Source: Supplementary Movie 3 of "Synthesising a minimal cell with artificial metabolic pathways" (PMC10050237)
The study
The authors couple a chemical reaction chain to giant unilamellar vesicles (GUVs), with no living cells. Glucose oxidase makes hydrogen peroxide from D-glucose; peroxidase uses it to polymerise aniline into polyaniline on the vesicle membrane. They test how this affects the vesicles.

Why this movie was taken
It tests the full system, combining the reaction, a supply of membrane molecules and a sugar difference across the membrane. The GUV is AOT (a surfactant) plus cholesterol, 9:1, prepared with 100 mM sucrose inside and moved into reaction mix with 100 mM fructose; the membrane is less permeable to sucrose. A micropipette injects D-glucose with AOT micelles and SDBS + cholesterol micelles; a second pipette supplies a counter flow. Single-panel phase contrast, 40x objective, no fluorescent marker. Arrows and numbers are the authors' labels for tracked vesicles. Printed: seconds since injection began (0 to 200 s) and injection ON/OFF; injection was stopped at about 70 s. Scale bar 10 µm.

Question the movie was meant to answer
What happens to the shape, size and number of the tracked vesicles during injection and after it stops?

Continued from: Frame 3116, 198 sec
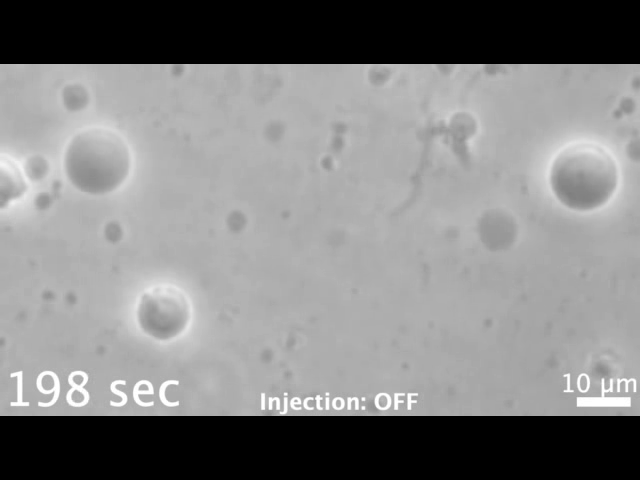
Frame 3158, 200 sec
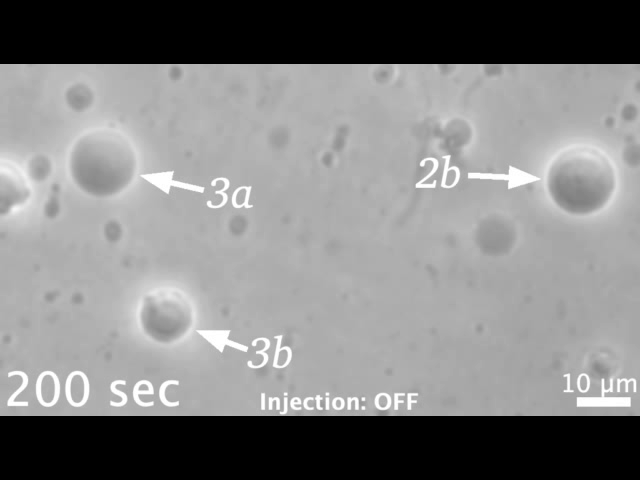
The system ends as three separate vesicles from the original one: 3a, 3b and 2b all stay round, with no budding, division or bursting in these last 2 s, about 130 s after the supply stopped. The authors' label confirms that the roughly 12 µm vesicle is 2b; the unlabelled 7.5 µm vesicle is not counted as its daughter.

Vesicles 3a, 3b and 2b measure about 12.2, 9.6 and 12.4 µm, against 11.6 µm for vesicle 1 at 0 s. Total membrane area and enclosed volume have therefore both risen about 2.9-fold, though focus and depth make this rough. Close to the end of injection (67-72 s), when they were about 10.2, 7.5 and 11 µm, area had already doubled and volume risen about 1.8-fold. Since then, without division, area has grown another 40% and volume over 60%. So area led while the supply ran, as division requires, and volume led afterwards. The later volume fits water entry. Because the vesicles already looked spherical when the supply stopped, the later area cannot come from slack in their outlines alone; leftover micelles or hidden membrane are needed. Polyaniline's part cannot be seen here.

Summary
The vesicle is a closed AOT and cholesterol membrane around sucrose. Micelle uptake should add membrane area, while fructose entering faster than sucrose leaves should draw in water and add volume. Extra area relative to volume allows deformation and division; matched gains let a sphere grow. Vesicle 1 stayed a single sphere of about 12 µm until 38 s. A second body bulged past its rim at 41-42 s, passed behind it, and the two were separate as 2a and 2b by 47 s. Between 59 and 67 s, 2a probably gave 3a and 3b. Injection then stopped, and no further division of these vesicles is evident to 200 s, but they did not stop growing. Vesicle 3b widened from about 7.5 µm (67 s) to 9.6 µm (151 s), 2b from about 11 µm (70 s) to 12.3 µm (131 s), and 3a stayed at 10.2 µm until about 160 s before reaching 12.2 µm at 200 s. A 7.5 µm neighbour in the same view did not change. Total area and volume end about 2.9-fold above vesicle 1 at 0 s. The second body at 2b's edge at 67 s was probably an overlying neighbour, so 2b is not shown dividing. Polyaniline, as both product and possible neck-breaker, was invisible.

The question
The movie answers this largely for number and size, less for mechanism. During injection the tracked number rose from one to two (41-47 s) and then three (59-67 s), with spheres reforming after each step and area doubling while volume rose about 1.8-fold. After injection stopped the number stayed at three, while area grew another 40% and volume over 60%, in different vesicles at different times. The vesicles stayed round except for a brief elongation of 3a (about 163-175 s). No neck was clearly resolved, so arrivals from another depth are not excluded; 2b was partly out of view at 60-65 s. Sizes at lost focus, as at 186 and 193-194 s, should be ignored. Two companion movies help. Without the volume-inflation step (Movie 2), one vesicle also became three, and summed area rose about 1.2-fold from 4 to 56 s with almost no change in volume, so inflation is not needed for division but fits the volume gain here. In Movie 4, with injection paused, a daughter swelled from 6.7 to 8.6 µm (38-82 s) beside a sister that stayed near 8.7 µm, and the authors report that division resumed at the next injection. Together these link division to supply and swelling to the sugar difference. They do not isolate polyaniline.

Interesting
1. Sister vesicles swell at different times. Vesicle 3b grows first and levels off near 9.6 µm; 3a waits about 90 s, then gains over 40% in area and about 75% in volume in 40 s, staying paler. Both need far more membrane than stretching allows, so leftover micelles or hidden membrane are required. Confidence is fairly high that the growth is real, low for the membrane source. Test with z-stacks, a membrane dye and an encapsulated volume marker.

2. Small bodies repeatedly appear at a large vesicle's rim after the supply stops. A dark patch inside 3a preceded a nub at 76 s that left as a small vesicle by 88 s; another nub (162-170 s) vanished within about half a second as 3a was enlarging. They could be buds, neighbours sliding past or vesicles fusing and giving up membrane. Confidence is low for each. Test by confocal stacks and a two-colour lipid-mixing assay.

3. A roughly 5 µm vesicle, probably from the cluster that lay over 2b, carries a flexible chain that later looks like a thin tail (135-198 s). Surplus membrane may be stored as a tubule instead of dividing. Confidence is moderate for a tubule and low for its attachment. Test with membrane dye and photobleaching recovery across the junction.

